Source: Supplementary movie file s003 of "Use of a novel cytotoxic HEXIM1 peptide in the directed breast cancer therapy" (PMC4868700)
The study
The authors made a short peptide from the basic region (BR, amino acids 147-164) of human HEXIM1, a protein that binds p53 and the nucleolar protein NPM. They joined it to a carrier peptide, either FGF (cell-penetrating) or LTV (breast cancer-targeting), and tested what it does to cultured human cells with and without p53.

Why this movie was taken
It belongs to the live imaging of HCT116 cells, p53 wild-type or p53 knockout, grown overnight on glass and given 0.5% DMSO, FGF peptide alone or FGF-BR (30 µM). This file is most likely an FGF-BR treatment; which p53 genotype is shown is unsure. Single panel, differential interference contrast (DIC) on a Nikon spinning disk microscope, grey scale, no fluorescent marker. 20 frames; no clock or scale bar is visible in the first and last frames, and the frame interval is not stated.

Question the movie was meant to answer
Does the appearance of the cells change during peptide treatment, and if so, where in the cell and in what order?

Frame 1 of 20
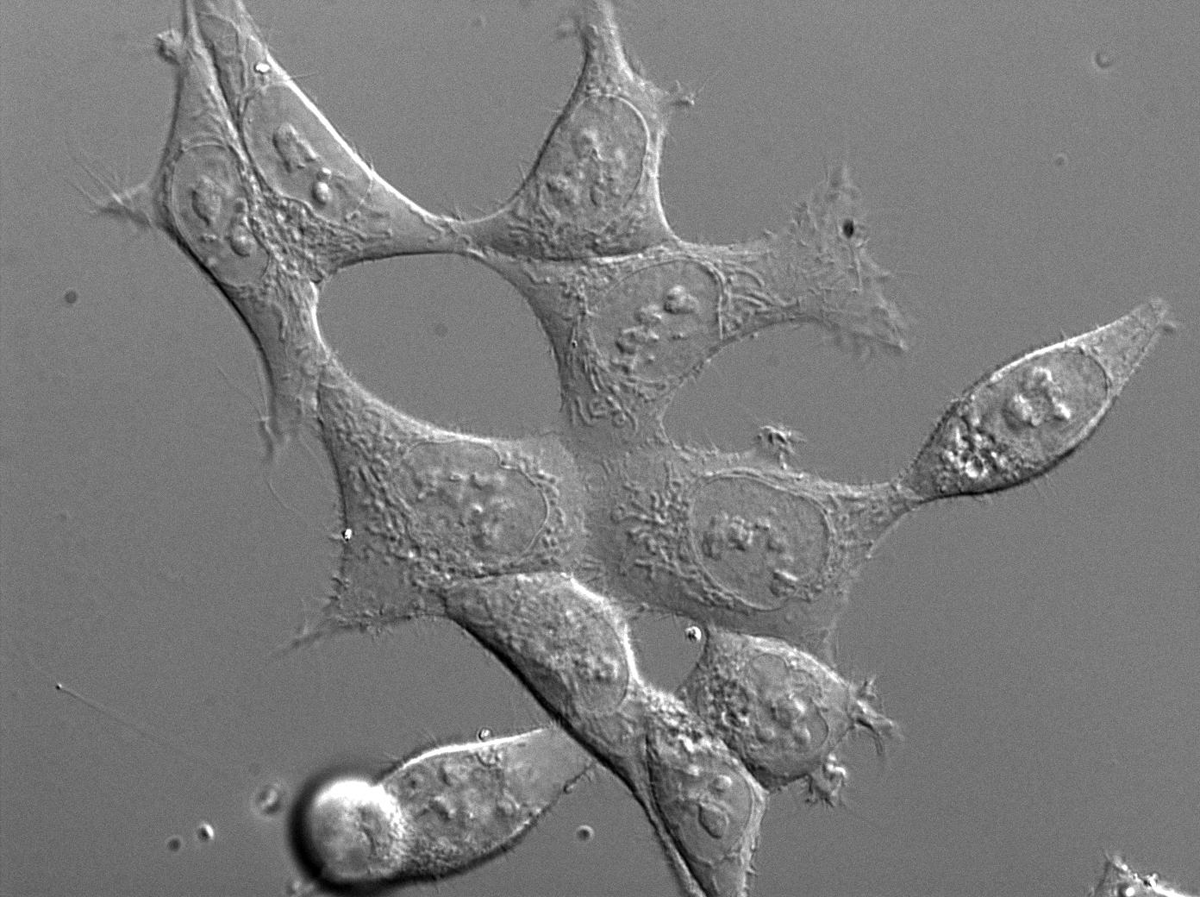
These HCT116 colon carcinoma cells are, at this point, attached, spread and apparently intact, so they give a baseline for judging the peptide. They form a loose epithelial network, joined by thin bridges and broad contacts and anchored at their free edges by fine filopodia or retraction fibres. Contrast here comes from refractive-index gradients, which show organelles without a label. Thread-like structures packed around the nuclei, most likely mitochondria, are long and separate in the flattest cells, which suggests an energised, osmotically balanced cytoplasm. Each clear nucleus has a smooth, thin envelope and several raised, irregular nucleoli, the sites of ribosome production where NPM is concentrated.

HEXIM1 normally restrains transcription elongation by holding P-TEFb inactive with 7SK RNA, and its basic region also binds NPM and p53. If this is FGF-BR, the carrier should bring that strongly basic segment across the plasma membrane. The movie can then show whether membrane, cytoplasm or nucleus and nucleoli change first.

Not every cell is identical: the spindle-shaped cell holds a cluster of vacuoles beside its nucleus, and a rounded body sits against another cell, perhaps a mitotic or dying neighbour. No widespread blebbing or swelling is visible. One frame cannot reveal p53 genotype or whether peptide is already acting.

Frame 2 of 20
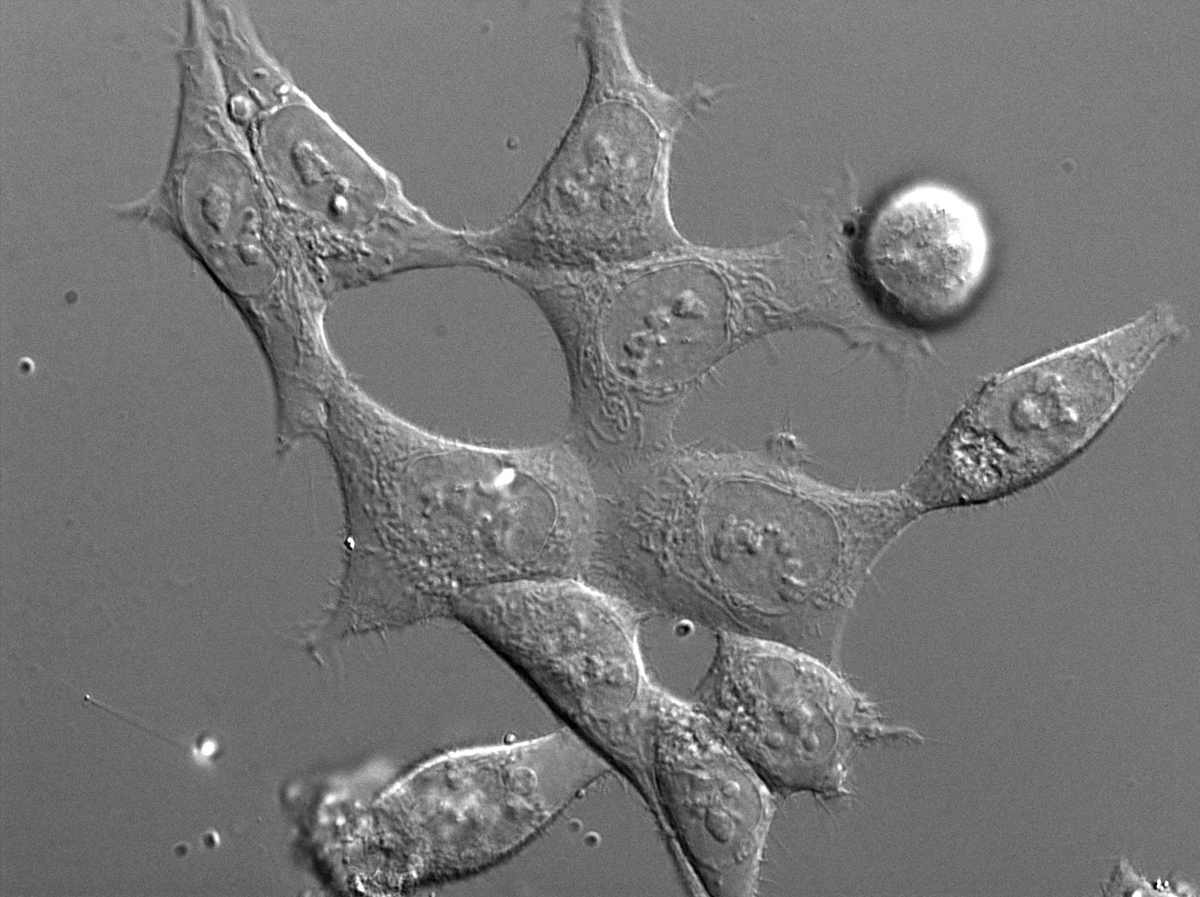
The attached HCT116 network is still intact, so there is no general loss of membrane or nuclear integrity yet. Mitochondria in the flat central cells remain long and thread-like around their nuclei, nuclear outlines stay smooth and nucleoli keep their irregular, raised form.

The first cell to fail is a rounded one. The body attached to the lower spindle-shaped cell has lost its smooth, refractile rim and become a lumpy, ragged mass in the same place, probably because its plasma membrane has given way and soluble protein has escaped. It could already have been dying. A second spherical, granular cell now sits over the central cell's outer lamella; because that lamella and its own cell body persist, the sphere is a newcomer, probably a loosely attached or floating cell carried there by medium movement, and it still has its bright rim. In the upper-left pair, small vacuoles have appeared beside one nucleus, which could reflect endocytic uptake or mild stress. None of this yet identifies a peptide effect.

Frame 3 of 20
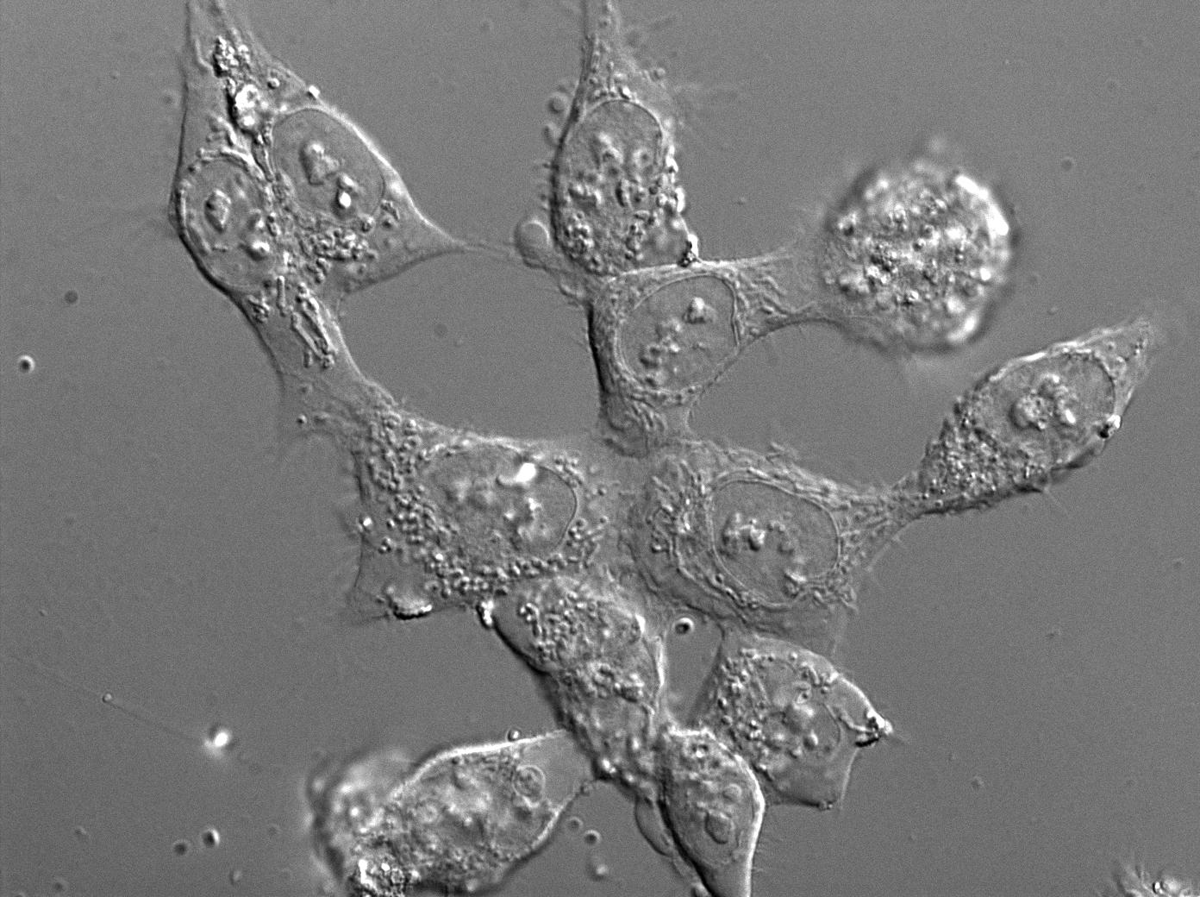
The HCT116 cells have begun a widespread injury response, in the cytoplasm and at the cell surface before any obvious nuclear breakdown. In the left central cell, the upper cell, parts of the upper-left pair and several lower cells, the mitochondrial threads have given way to rounded granules and small vesicles, probably mitochondria fragmenting and swelling, perhaps with dilated endosomes or ER. The upper cell has blebbed and narrowed, reducing its link to the upper-left pair to a thin strand, so its cortex and adhesions are failing. The sphere has enlarged and lost its smooth, refractile rim, suggesting water entry through a leaky membrane, the change the lower rounded body made one frame earlier.

Nuclear envelopes stay smooth and nucleoli remain raised, though the right central nucleus covers about 15% less area as its cell draws in. That cell and the flat cell beside the sphere keep many mitochondrial threads, so injury is not synchronous. A basic peptide permeabilising the plasma membrane would fit, but so would a mitochondrial route: a later paper reports that this basic region, once carried into cells, depolarises mitochondria [PMC6376162]. The paper's other movie, with unlabelled treatment, keeps its cells spread and thread-filled throughout, which argues against the imaging alone as the cause.

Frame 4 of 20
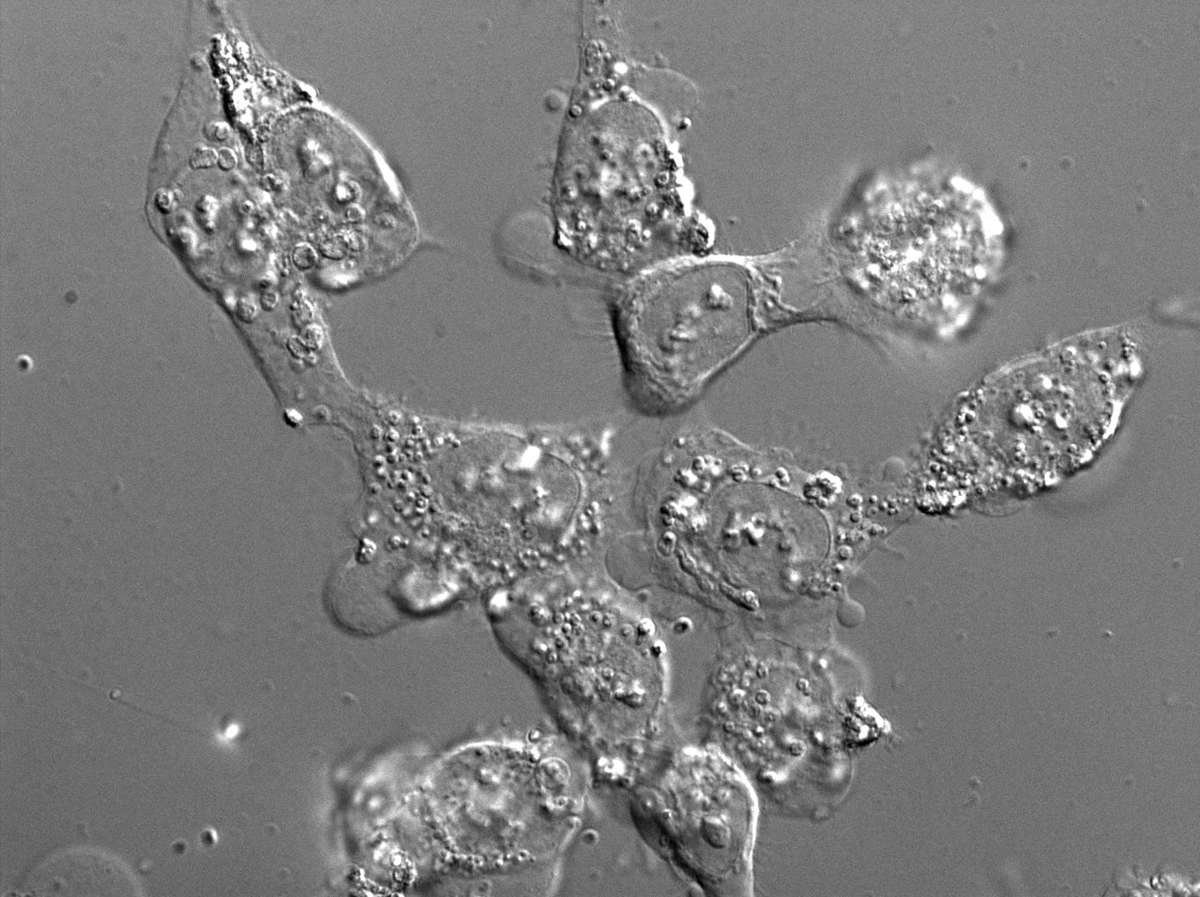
Injury has spread to nearly every HCT116 cell, and the plasma membrane is now lifting off its actin cortex. Pale, smooth, organelle-free blebs balloon from the left central cell, the upper cell, the flat right-central cell and the lower-right cell, as expected if water enters faster than ion pumps can remove it. The right-central cell, which still had mitochondrial threads, now holds swollen vesicles and one beaded strand. In its neighbours the granules have become ring-like spheres, probably swollen mitochondria, perhaps with dilated ER or endosomes.

Contacts are also failing. Where the upper-left pair joined the upper cell, only a short stub and a faint fibre over the bleb can be made out. The flat cell beside the sphere has pulled back from the central group into a rounded edge, but it keeps mitochondrial threads and a clear nucleus.

Nucleoli are changing too: the lobed nucleolus of the right spindle-shaped cell is replaced by separate compact bodies, and the right central cell's nucleolar chain gathers into denser clumps. This may be an early nucleolar response. Several nuclear outlines are harder to follow, partly behind vesicles, and the right central nucleus has contracted further. Large clear blebs without nuclear fragmentation favour swelling, lytic death over classical apoptosis, probably through membrane permeabilisation, though leakage is not measured.

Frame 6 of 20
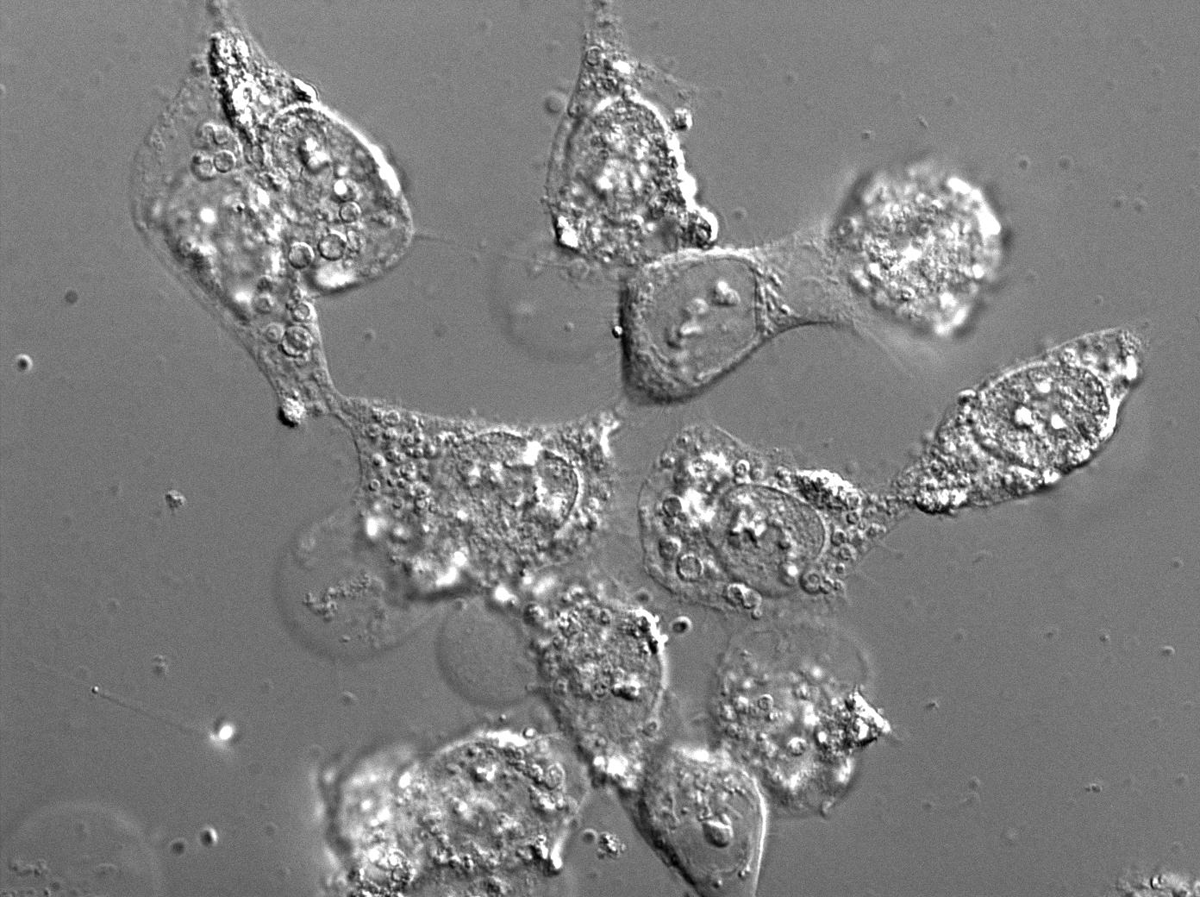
The HCT116 cells are losing control of their volume: existing blebs keep swelling and new ones form. The cell below the central pair starts a bleb at its left flank, which becomes a large smooth sphere by this frame. The blebs of the left central and upper cells have widened and faded, so their contents now nearly match the medium's refractive index, as expected if cytosolic protein is diluted by water or leaking out. Granular clumps gather within the outline of the left central bleb; they may be organelles or coagulated protein inside it, or aggregates on the glass beneath, since a few small clumps also lie on open glass.

The right-central cell's last mitochondrial strand has been replaced by swollen vesicles. Nuclear change is now under way: the right spindle-shaped cell's nucleus turns grainy first, with compact nucleoli standing out, and the right central nucleus follows while its area falls to about 60% of its starting size. Chromatin is probably coarsening, although overlying cytoplasm could contribute. The flat cell beside the sphere keeps a clear, smooth nucleus while its lower margin goes on retracting.

A fine, beaded strand still joins the upper-left pair to the upper cell.

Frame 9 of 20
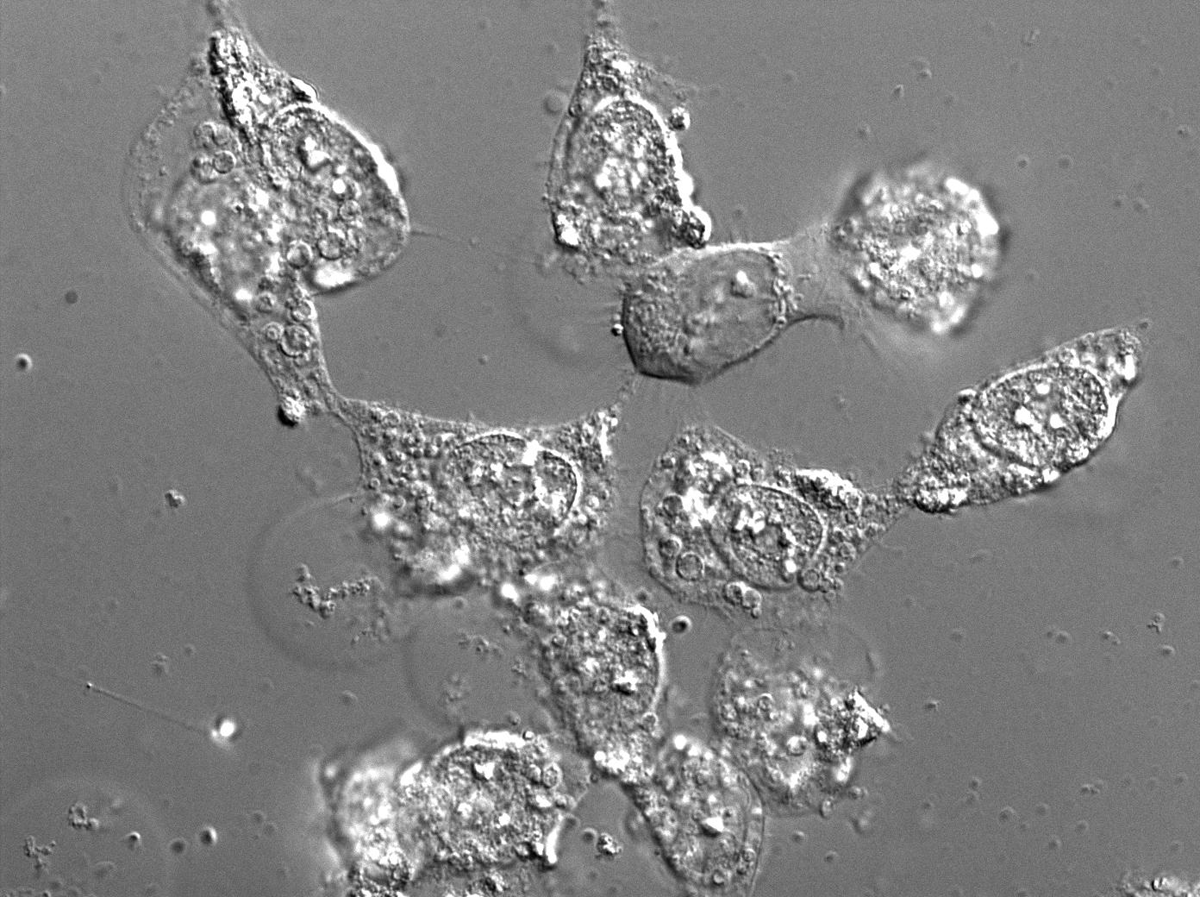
Most HCT116 cells have nearly stopped changing shape, as expected once active cell movement has ceased, while the late ones now succumb. The lowest cell still had its shaded relief and a clear nucleus at frame 6, with granules gathering above it; within about one frame it fills with vesicles and loses that relief, suggesting that its plasma membrane failed and soluble protein escaped. Its nucleolus stands out as a compact body, and by this frame its nucleus is turning coarse. The flat cell beside the sphere is at an earlier stage: its lower margin retracts to an angular edge on fine fibres, and small granules crowd its end away from the sphere, hiding part of the nucleus and one nucleolus. It keeps its relief and so probably much of its cytosol.

The two large blebs beside the central cells widen and fade further, and granular clumps now appear within the outline of the second as well, either inside it or on the glass beneath. Clumps are also becoming more common on open glass. In the left and right central cells, nuclear envelopes stand out sharply around coarse interiors with nucleoli still visible. The right central nucleus has shrunk to about half its original area, partly perhaps because its cell is no longer spread flat. These nuclei persist without fragmenting, which further favours lytic death.

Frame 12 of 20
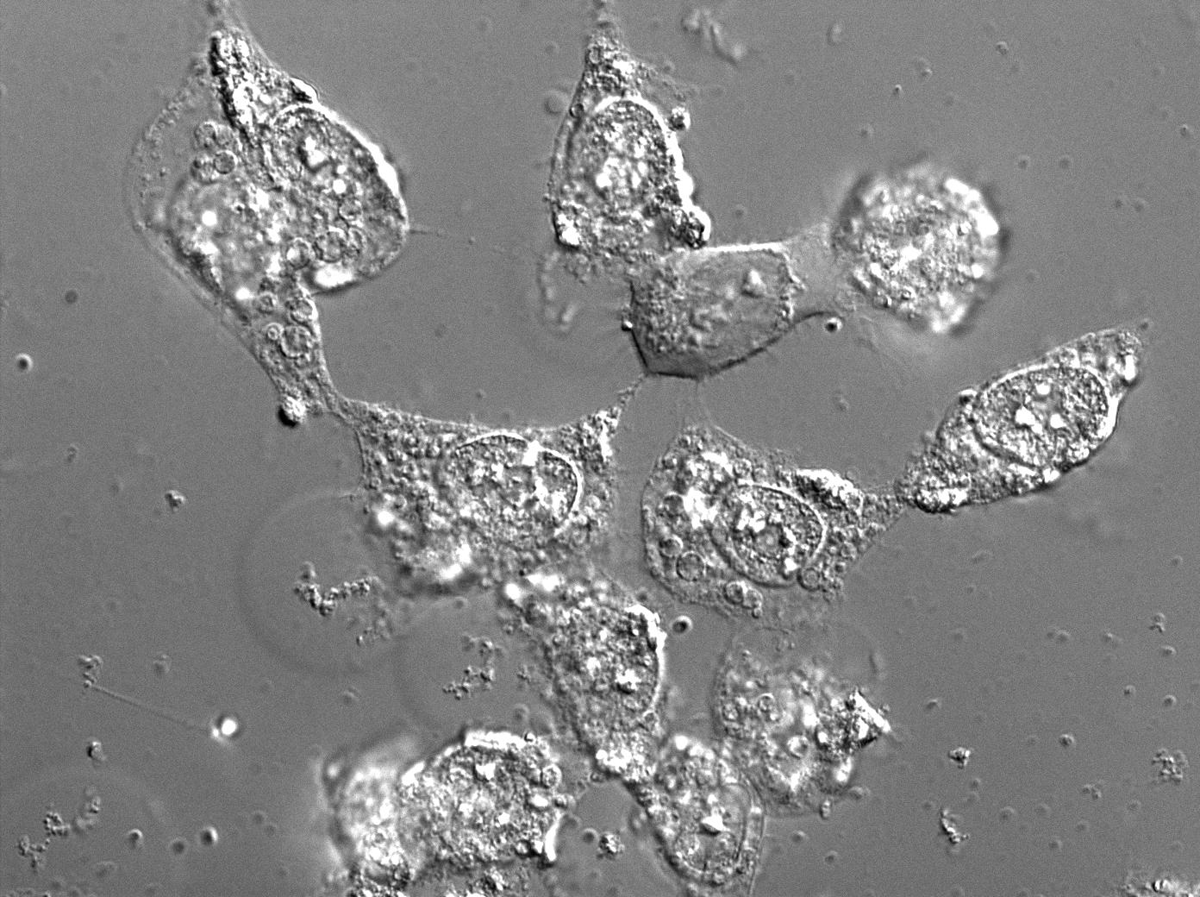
The flat cell beside the sphere is now the only HCT116 cell still clearly changing shape. It draws in its left and lower margins into straight, taut edges and shifts slightly toward the sphere, while its bridge to the left central cell stays attached and finer tethers become visible to the right central cell. It probably still has ATP and a contractile actomyosin cortex. Its nucleolus and shaded relief persist, so large-scale loss of cytosol is unlikely, although granules crowd the end away from the sphere.

The other cells are almost fixed in form, their coarse nuclei neither fragmenting nor shrinking appreciably further, as expected of dead, permeabilised cells. Their residual blebs only widen slightly and fade, which could be passive swelling.

Granular clumps grow within the second bleb's outline and appear at the upper cell's bleb, but similar clumps also collect quickly in cell-free areas. Aggregates settling from the medium therefore become the more likely reading, perhaps leaked protein or RNA complexed with the basic peptide.

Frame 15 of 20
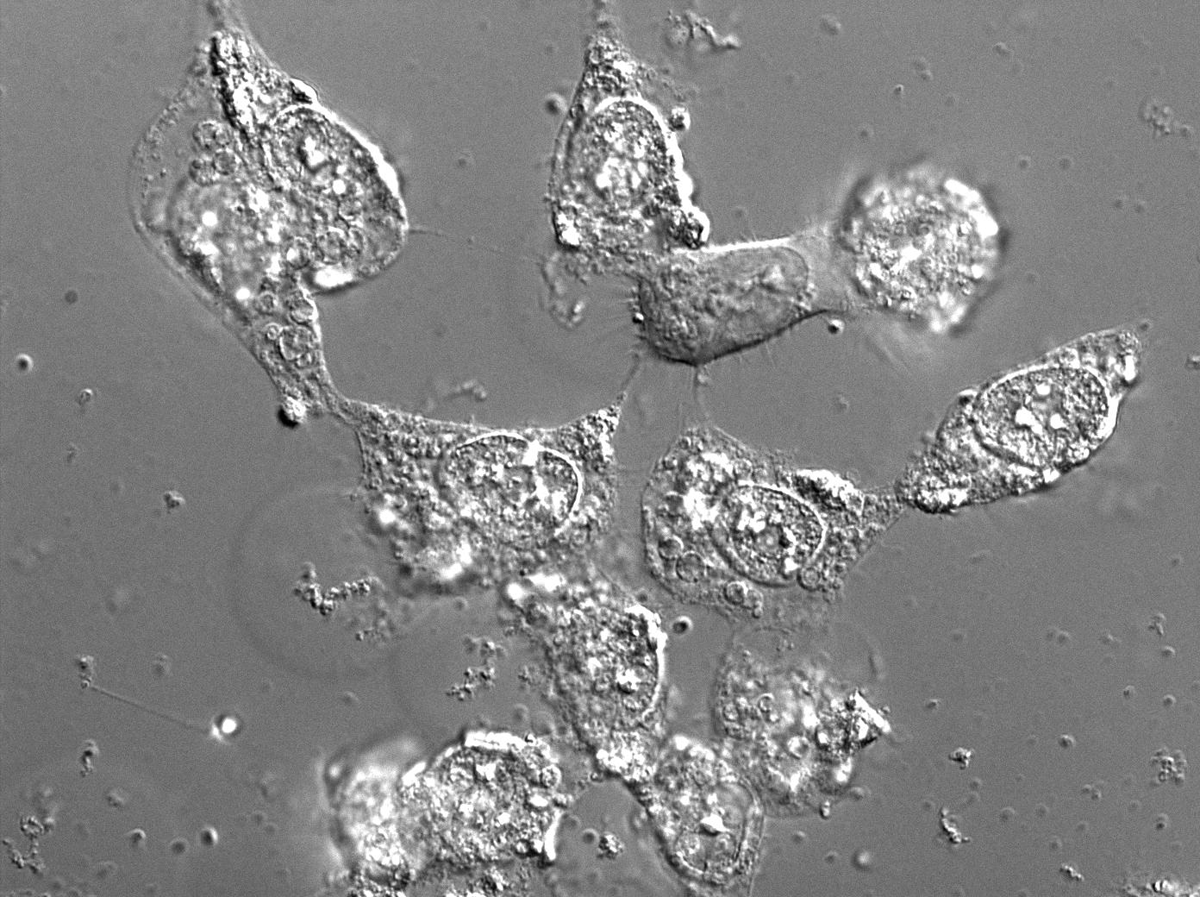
The flat cell beside the sphere keeps contracting and rounding up, still the only HCT116 cell clearly acting on its surroundings. Its angular lower-left margin pulls in and becomes more curved, and its body and nucleolus shift toward the sphere. Short retraction fibres bristle along the left and lower edges, where membrane probably stays pinned at old adhesions. The bridge to the left central cell stretches into a thin strand, and a second distinct tether runs from a point on its lower edge to the right central cell. Both neighbours stay in place, so the pull seems to come from the flat cell's own actomyosin. Its left cytoplasm stays crowded with small granules or vesicles, so it is injured too, but its retained relief argues against the large loss of cytosol inferred for the others.

Those cells remain fixed, with coarse, unfragmented nuclei; the left bleb alone widens slightly. New clumps appear in open areas away from any cell, which strengthens the view that they settle from the medium, though their composition is unknown.

